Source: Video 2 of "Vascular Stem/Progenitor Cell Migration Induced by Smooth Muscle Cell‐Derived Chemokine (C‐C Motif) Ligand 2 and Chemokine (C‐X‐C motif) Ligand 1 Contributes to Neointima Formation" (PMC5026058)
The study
The authors grow Sca-1+ vascular progenitor cells from mouse vein grafts (vena cava grafted to the carotid artery, adventitial cells sorted with anti-Sca-1 magnetic beads) and test whether factors from smooth muscle cells (SMCs) affect their movement, in culture and in injured mouse arteries.

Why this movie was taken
It is the treated half of a single-cell tracking pair. Progenitor cells are filmed in culture with SMC-conditioned medium (serum-free medium in which SMCs were kept overnight); Video 1 is the control, in serum-free medium. One panel of greyscale transmitted-light time-lapse, no fluorescent marker. Coloured dots mark tracked cells and coloured lines their paths; colours appear only to tell tracks apart, and some cells are untracked. Incubation was 20 h (overnight); the frame interval is not stated and no clock is printed. 111 frames. The scale bar is labelled 240.00, probably µm, but the unit is illegible.

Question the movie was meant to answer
How do single progenitor cells move in SMC-conditioned medium, in speed and in directional persistence, for comparison with control cells?

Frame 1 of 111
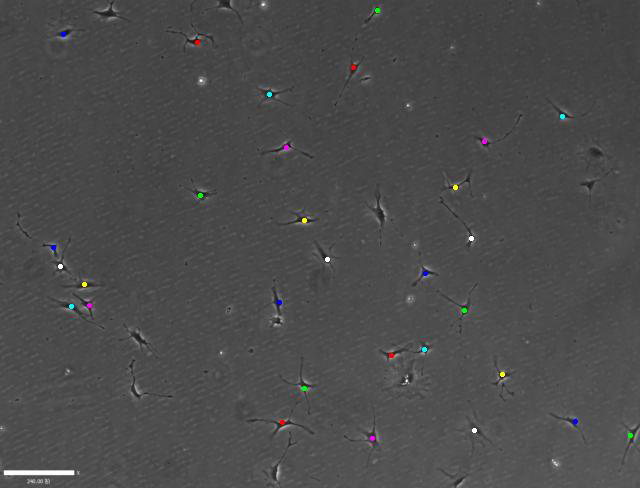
These are Sca-1+ progenitor cells from the adventitia of mouse vein grafts, attached to a flat culture surface and bathed in medium that smooth muscle cells have conditioned with whatever they secrete. Mesenchymal cells of this kind generally crawl by pushing out actin-driven protrusions, gripping the substrate through integrin adhesions and using myosin contraction to pull the body forward and release the rear. Secreted factors could act through surface receptors to make protrusion more frequent or keep one front dominant longer, raising speed or persistence. Because the medium presumably surrounds every cell evenly, the test is of motility itself rather than of homing toward a source.

At the start the cells are well attached and sparse, most with open substrate around them, so contact should restrict few of them; a small cluster near the left edge is an exception. Many are stellate, with three or more thin processes pulling from a compact body, which suggests several competing fronts and no settled direction. Others are bipolar or carry one long process, a more polarised shape, but a still image cannot tell a leading extension from a trailing tail. Their orientations share no obvious common direction. No paths exist yet, so speed and persistence remain unknown.

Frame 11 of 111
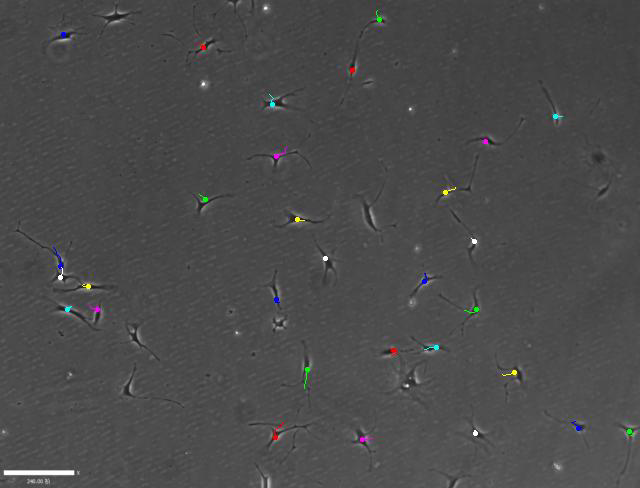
The progenitor cells are now crawling individually, and cell bodies move up, down, left and right, as expected if the conditioned medium acts on motility without supplying a shared gradient. The clearest case is a stellate cell in the lower centre: its body advances along its long process, about a quarter of a scale bar, while its side arms dwindle and it becomes spindle-shaped. That process was therefore a leading extension, and one front has probably won out over the others. A cell right of centre instead shifts left and leaves a long thin arm behind, suggesting that adhesions at the rear release slowly.

Motility is uneven: several cells remodel their processes yet barely shift their bodies, probably because opposing fronts still balance. One of the paired cells near the centre moves away from its neighbour, so contact may bias some paths. These tracks are too short to judge persistence or any effect of SMC factors.

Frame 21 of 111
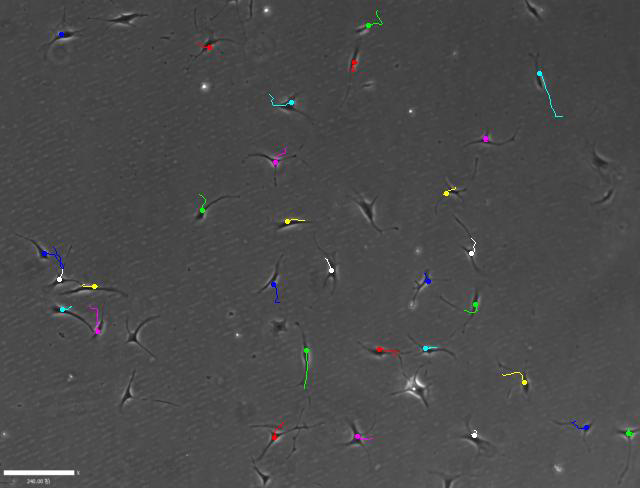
The progenitor cells are separating into persistent runners and turners. The fastest, at upper right, hardly shifts at first, then runs about 0.6 of a scale bar almost straight along its long process. That process was its leading front, and probably one stable actin-rich front with prompt rear release sustains the run. The spindle-shaped cell in the lower centre also keeps its heading, so its polarity has held.

Others re-polarise: a cell upper left of centre swings sideways, and one at lower right turns through roughly a right angle. In a touching pair right of lower centre, one cell reverses to follow its neighbour, so contact does not simply repel these cells.

Just below that pair, a broad, many-armed cell abruptly draws in and becomes bright at its edges, meaning its body has thickened. This could be contraction, detachment or rounding before division; no division is visible yet. Headings still differ, and without the control nothing can be credited to SMC factors.

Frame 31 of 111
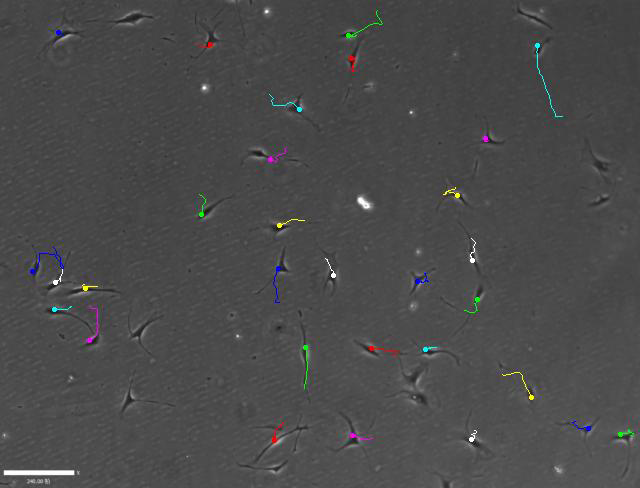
The rounding progenitor cell below the touching pair has now divided, which settles the earlier question: its drawing-in was mitotic rounding. It becomes a compact bright body, elongates into two lobes, then flattens into two adjacent daughters that send out new processes, about seven frames after rounding began. A second cell, above centre, narrows from stellate to spindle, rounds up and ends as a bright doublet, probably in cytokinesis. Rounding cells generally dismantle most of their adhesions, so crawling pauses. Neither cell is tracked. Cells in the serum-free control also divide during this period, so SMC factors are not needed for these divisions.

Among the crawlers, the upper-right runner's body keeps its heading, adding about 0.4 of a scale bar at a lower average pace. Its front, however, forks late in the interval, and only the branch bending sideways remains, still short of an elongated neighbour. Front competition has thus begun before any visible contact. The lower-centre spindle cell nearly stalls while its front process lengthens, so protrusion has outpaced body movement, perhaps because rear adhesions hold. Another cell, right of and above centre, doubles back, so persistence still varies between cells.

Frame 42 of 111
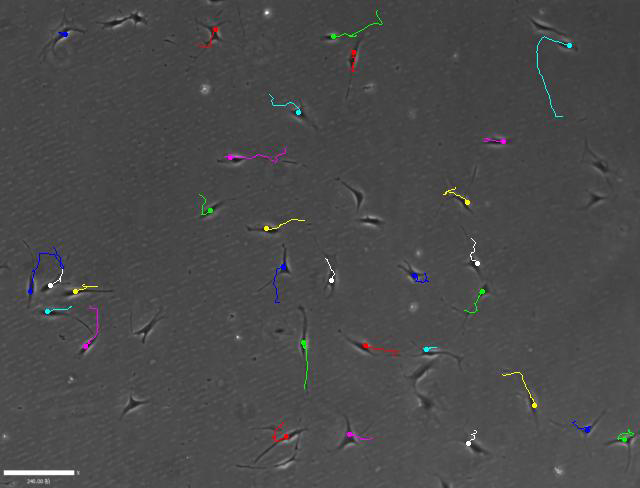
Division now interrupts crawling in a third progenitor cell, while the fastest runner loses its straight heading. The bright doublet above centre was in cytokinesis, as suspected: it flattens into two daughters that first lie side by side, then extend processes and draw apart, one becoming spindle-shaped. At upper left, an untracked elongated cell rounds up, briefly looks blebbed, then spreads as two cells still touching. Blebbing is common late in division, when cortical tension is high and adhesions are few.

The upper-right runner's body turns sharply into the sideways branch of its forked front, then travels beside the elongated neighbour for about 0.4 of a scale bar. The tips of the two cells almost meet just after the new branch has taken over, so contact did not visibly start this turn, although it may have reinforced the new front.

Left of and above centre, another cell becomes a runner, advancing about 0.6 of a scale bar as a narrow spindle. It leaves a thin strand, probably a poorly released or shed tail. The lower-centre spindle cell remains nearly stalled.

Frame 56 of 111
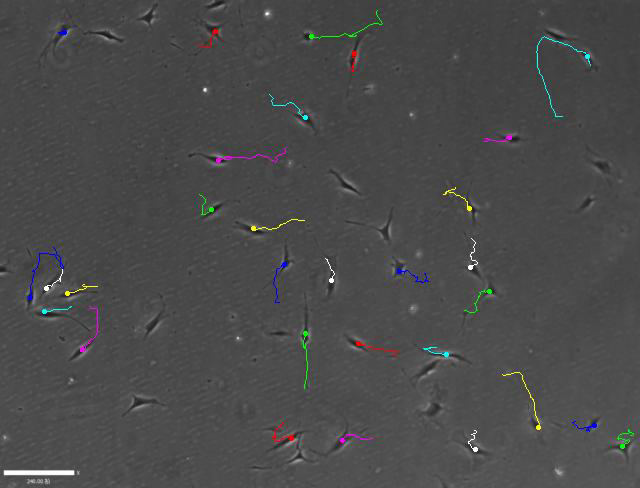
Daughter cells from the recent divisions are becoming independent crawlers. At upper left the two sisters lose contact and move apart, one toward the tracked stellate cell and the other away from it. Near the centre, one sister advances about a quarter of a scale bar, trailing a long tail, then becomes three-armed, so a single front has probably given way to competing ones. The process linking the sisters below the touching pair thins almost to nothing. Spreading and re-adhesion have evidently restored traction.

In the touching pair, the tracked cell reverses: its body slides about 0.3 of a scale bar along its long process, so a tail can become a front, probably by redistributing actin assembly and contractility. The strand left by the narrow runner shrinks into a bright bead, showing that its tail was shed.

The former fastest runner slows beyond its neighbour, which begins to creep the same way behind it, by about 0.2 of a scale bar. A cell at top centre and one at lower right each hold course for about 0.3, and the lower-centre spindle cell edges forward again. Persistence is therefore a changing state, not a fixed trait of particular cells.

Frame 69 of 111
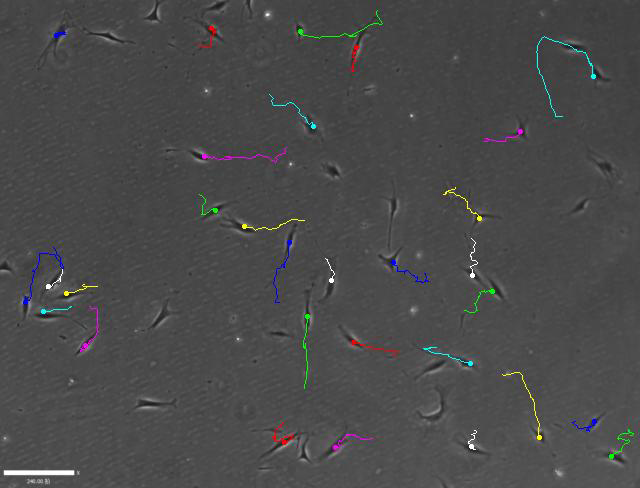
Several progenitor cells settle the competition between fronts and regain traction. The three-armed daughter near the centre gives up its side arm, stretches into a spindle and moves its body about a third of a scale bar upward. The arm is not fully withdrawn: its outer part snaps free and shrinks where it lay, so some adhesions outlasted the cell's pull. A second process stays behind, reaching the tracked stellate cell below, so this is probably a slowly releasing tail. Its sister instead shortens into a compact, many-pointed cell without rounding up.

The lower-centre spindle cell regains its pace on its old heading, adding about a quarter of a scale bar. Its polarity therefore outlasted the stall, as expected if rear adhesions had been holding it. In the touching pair, the tracked cell's body moves about a third of a scale bar farther into its long front process, away from its neighbour.

The former fastest runner bends downward, nearly opposite to its first run, so its net displacement shrinks while its path lengthens: fast crawling need not mean persistence. Its former neighbour now crawls along the path the runner has left, about half a scale bar behind. Left-cluster cells barely advance, perhaps because neighbours restrict them, although some isolated cells stall too.

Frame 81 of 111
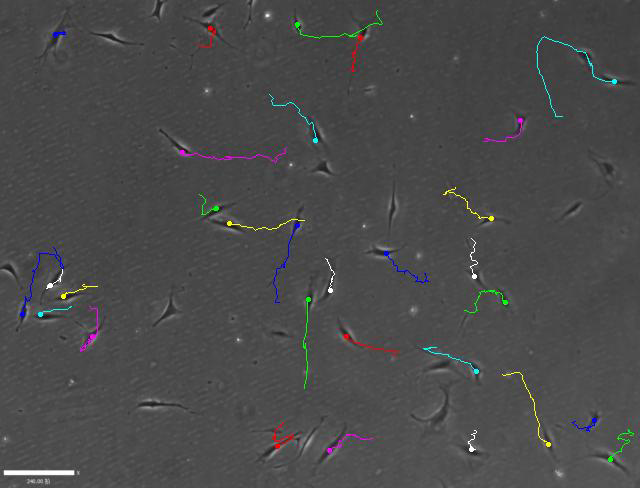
Many progenitor cells now keep moving while revising their headings. The former fastest runner ends its downward leg and swings about a right angle, adding roughly 0.3 of a scale bar; its net displacement grows again, so the earlier bend was not a lasting reversal. Its former neighbour keeps to the same path and reaches the earlier bend, which suggests that it is guided by something the runner left, although a loose tether or chance is possible. The narrow runner upper left of centre also covers about 0.3 as its front process swings obliquely, ahead of any clear turn in the body's path. Protrusion probably sets the new axis and contraction then brings the body along.

The lower-centre spindle cell gains nearly a quarter of a scale bar, but its front tip advances less, so the body is catching up beside a neighbour heading the opposite way. They pass without either visibly reversing.

Near the centre, the spindle-shaped daughter's tail shortens clear of the stellate cell, supporting slow release, while its compact sister spreads into three arms. One left-cluster cell backtracks, so crowding does not simply immobilise it. No new division is evident.

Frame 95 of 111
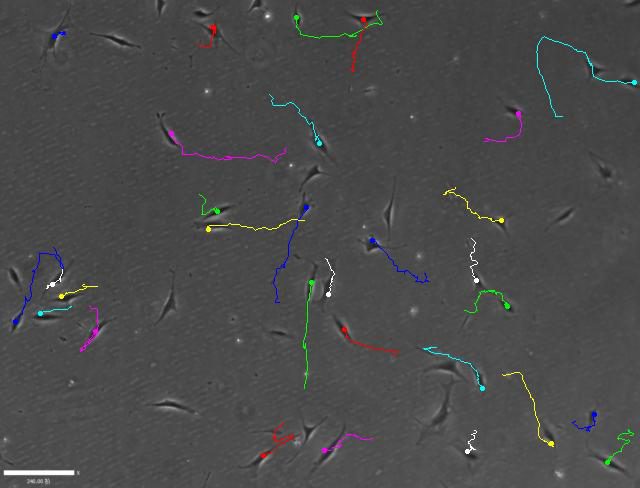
Protrusion leading and the body following is now clearest in the narrow runner upper left of centre: its body climbs about 0.3 of a scale bar along the process that had swung obliquely, which supports the idea that the front sets the new axis. The former fastest runner covers a similar distance almost straight after its turn, so polarity has stabilised again. Its former neighbour rounds the earlier bend and moves about 0.3 down the runner's old leg, then becomes three-armed close to where the runner turned next. Following a bend strengthens the case for a trail on the substrate over a shared straight heading.

Contact still does not dictate one response. Left of centre, a tracked cell slides about 0.3 of a scale bar beside a nearly stationary neighbour without turning back. The lower-centre spindle cell gains nearly a quarter of a scale bar, but its front tip now bends sideways, possibly foreshadowing a turn.

Other cells lose momentum or polarity: the long-tracked lower-right cell nearly stops, and an untracked spindle at the bottom becomes three-armed, probably as competing fronts reappear. No division is evident. Similar steps thus yield very different net displacements.

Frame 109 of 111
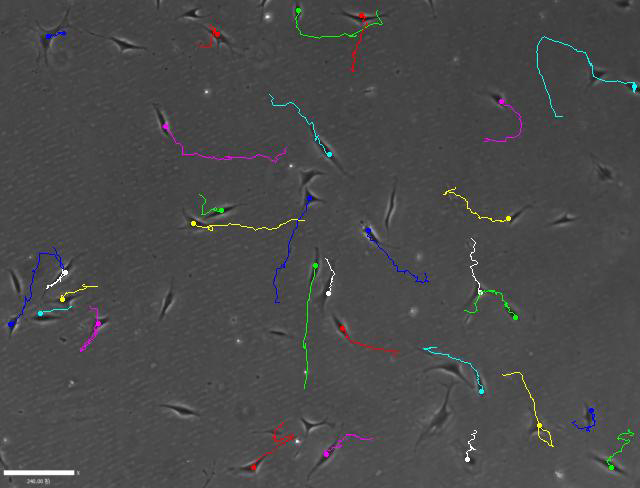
The progenitor cells are still switching fronts, and cells that had paused can restart in the opposite direction. The lower-right cell that had nearly stopped turns back upward in a narrow loop, moving about 0.3 of a scale bar, so its stall was probably a front collapsing before a new one formed at the former rear. A left-cluster cell also retraces its path. Near the centre, a tracked many-armed cell withdraws its side arms and narrows into a spindle, but its body has barely advanced, so polarity again precedes travel.

The lower-centre spindle cell gains another quarter of a scale bar upward; its bent tip did not foreshadow a turn. Its path is almost straight overall, about 1.8 scale bars net. The upper-right runner has covered nearly three but ends only about 1.1 from its start; now at the field edge, its later movement cannot be judged. The cell that followed its path nearly stalls once it becomes three-armed. Speed and persistence thus vary separately here.

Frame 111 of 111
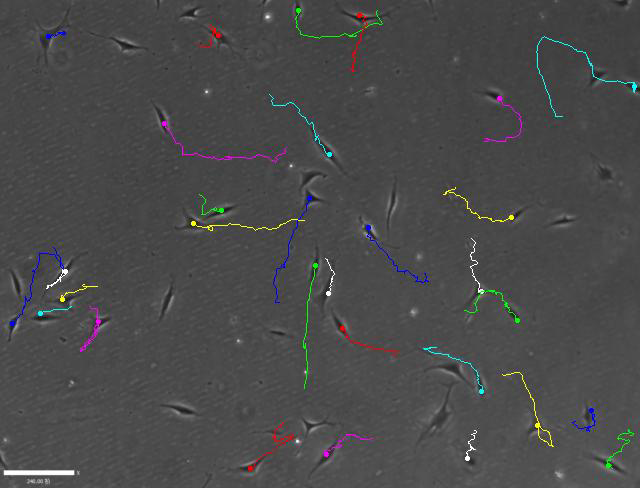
The progenitor cells simply continue in their existing states over these last two frames. Several polarised cells creep on along their established axes, including the curving cell at upper right, the bottom-edge spindle and the obliquely climbing narrow runner, each by no more than about 0.06 of a scale bar. The lower-centre spindle barely moves, which is too brief to call a stall. No division or new turn is evident.

The finished paths point in many directions with no significant shared heading, consistent with stimulation or permissiveness of random motility without a shared gradient. They range from nearly straight runs of about 1.8 scale bars net to retraced paths ending within 0.1 of their start, so persistence probably depends on how long each cell keeps one dominant front. If the bar is 240 µm and the movie spans 20 h, the farthest-travelling cells averaged about 21 µm/h net. The median net rate is about 9 µm/h, against about 5.5 in the serum-free control, and the paths are somewhat straighter. The two sets overlap widely, so one field of each suggests more displacement with SMC factors but does not establish it.

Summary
Sca-1+ progenitor cells crawl individually when one protrusive front dominates, and they stall or turn when fronts compete. Actin-driven protrusion, adhesion and myosin contraction probably drive this, but none is labelled. If 111 frames span 20 h, one frame is about 11 min; rounding to flattening then takes about an hour, plausible for mitosis.

Many cells began stellate (frame 1). By frames 11–31 (about 2–5.5 h) some had polarised, and the upper-right runner had covered about one scale bar almost straight. Three untracked cells divided between frames 21 and 42 (about 3.5–7.5 h), and their daughters spread and resumed crawling by frames 56–69 (about 10–12.5 h). The runner's front forked before any visible contact; its body then turned sharply beside a neighbour by frame 42 and turned repeatedly later. That neighbour followed the runner's path (frames 56–95). The lower-centre spindle cell stalled, then regained its heading and pace by frame 69.

Late on (frames 81–109, about 14.5–20 h), some cells held course while others reversed. Front processes often swung before bodies followed. Long tails released slowly or snapped off and shrank into beads (frames 42–72). Final headings diverged (frame 111).

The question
The movie answers this for treated cells. Progenitor cells in SMC-conditioned medium move singly, intermittently and in many directions. Over 30 tracks, net displacements run from about 0.1 to 1.8 scale bars. If the bar is 240 µm over 20 h, that is about 1–21 µm/h net, median about 9; speed along the path, sampled every five frames, has a median of about 15 µm/h. Persistence ranges from the nearly straight lower-centre cell (net/path about 0.97) to the upper-right runner, whose path of nearly three bars ended about 1.1 from its start. Speed and persistence therefore vary separately.

Scattered headings show no significant shared bias (Rayleigh p about 0.4), as expected for random motility without a gradient. In Video 1 (21 tracks), medians are lower: about 5.5 µm/h net, 11 µm/h along the path, and net/path 0.49 against 0.65 here. The ranges overlap widely (p about 0.06, 0.15 and 0.05), and the speed and straightness comparisons shift with sampling interval. With one field each, a gain in displacement and persistence is suggested, not established.

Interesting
1. All three divisions I noted fell between frames 21 and 42. The serum-free control shows seven completed divisions scattered from about frame 5 to 84, in a somewhat denser field. SMC factors are therefore not needed for division, and the clustering here may be chance among three events. Confidence is high for the first point, low for any effect of the medium on cycling. EdU pulses and division counts across many fields of equal density would test this.

2. The lower-centre cell nearly stalled from about frame 21 to 42 yet later resumed the same heading. Its polarity may outlast movement, through stable microtubules or a persistent front while rear adhesions hold. I am confident of the behaviour, not the mechanism. Imaging labelled actin and paxillin, with brief microtubule disruption during stalls, would test it.

3. Some cells reuse paths. An untracked cell followed the upper-right runner round a bend, about half a scale bar and roughly 5 h behind (frames 63–95). Left-cluster cells and the lower-right cell went back along or near their own paths (frames 56–109). In other systems migrating cells leave fibronectin and laminin footprints that steer later movement (PMC8257581), and fibroblasts and mesenchymal stem cells leave adhesive membrane tracks, which cancer cells follow when fibroblasts lay them down (PMC10431708). Here a trail is a guess: swapping front and rear, a tether or chance could also explain it. Confidence is high for the paths, low for the cause. Fibronectin and membrane staining of tracks, or plating fresh cells on decellularised tracks, would help separate these.

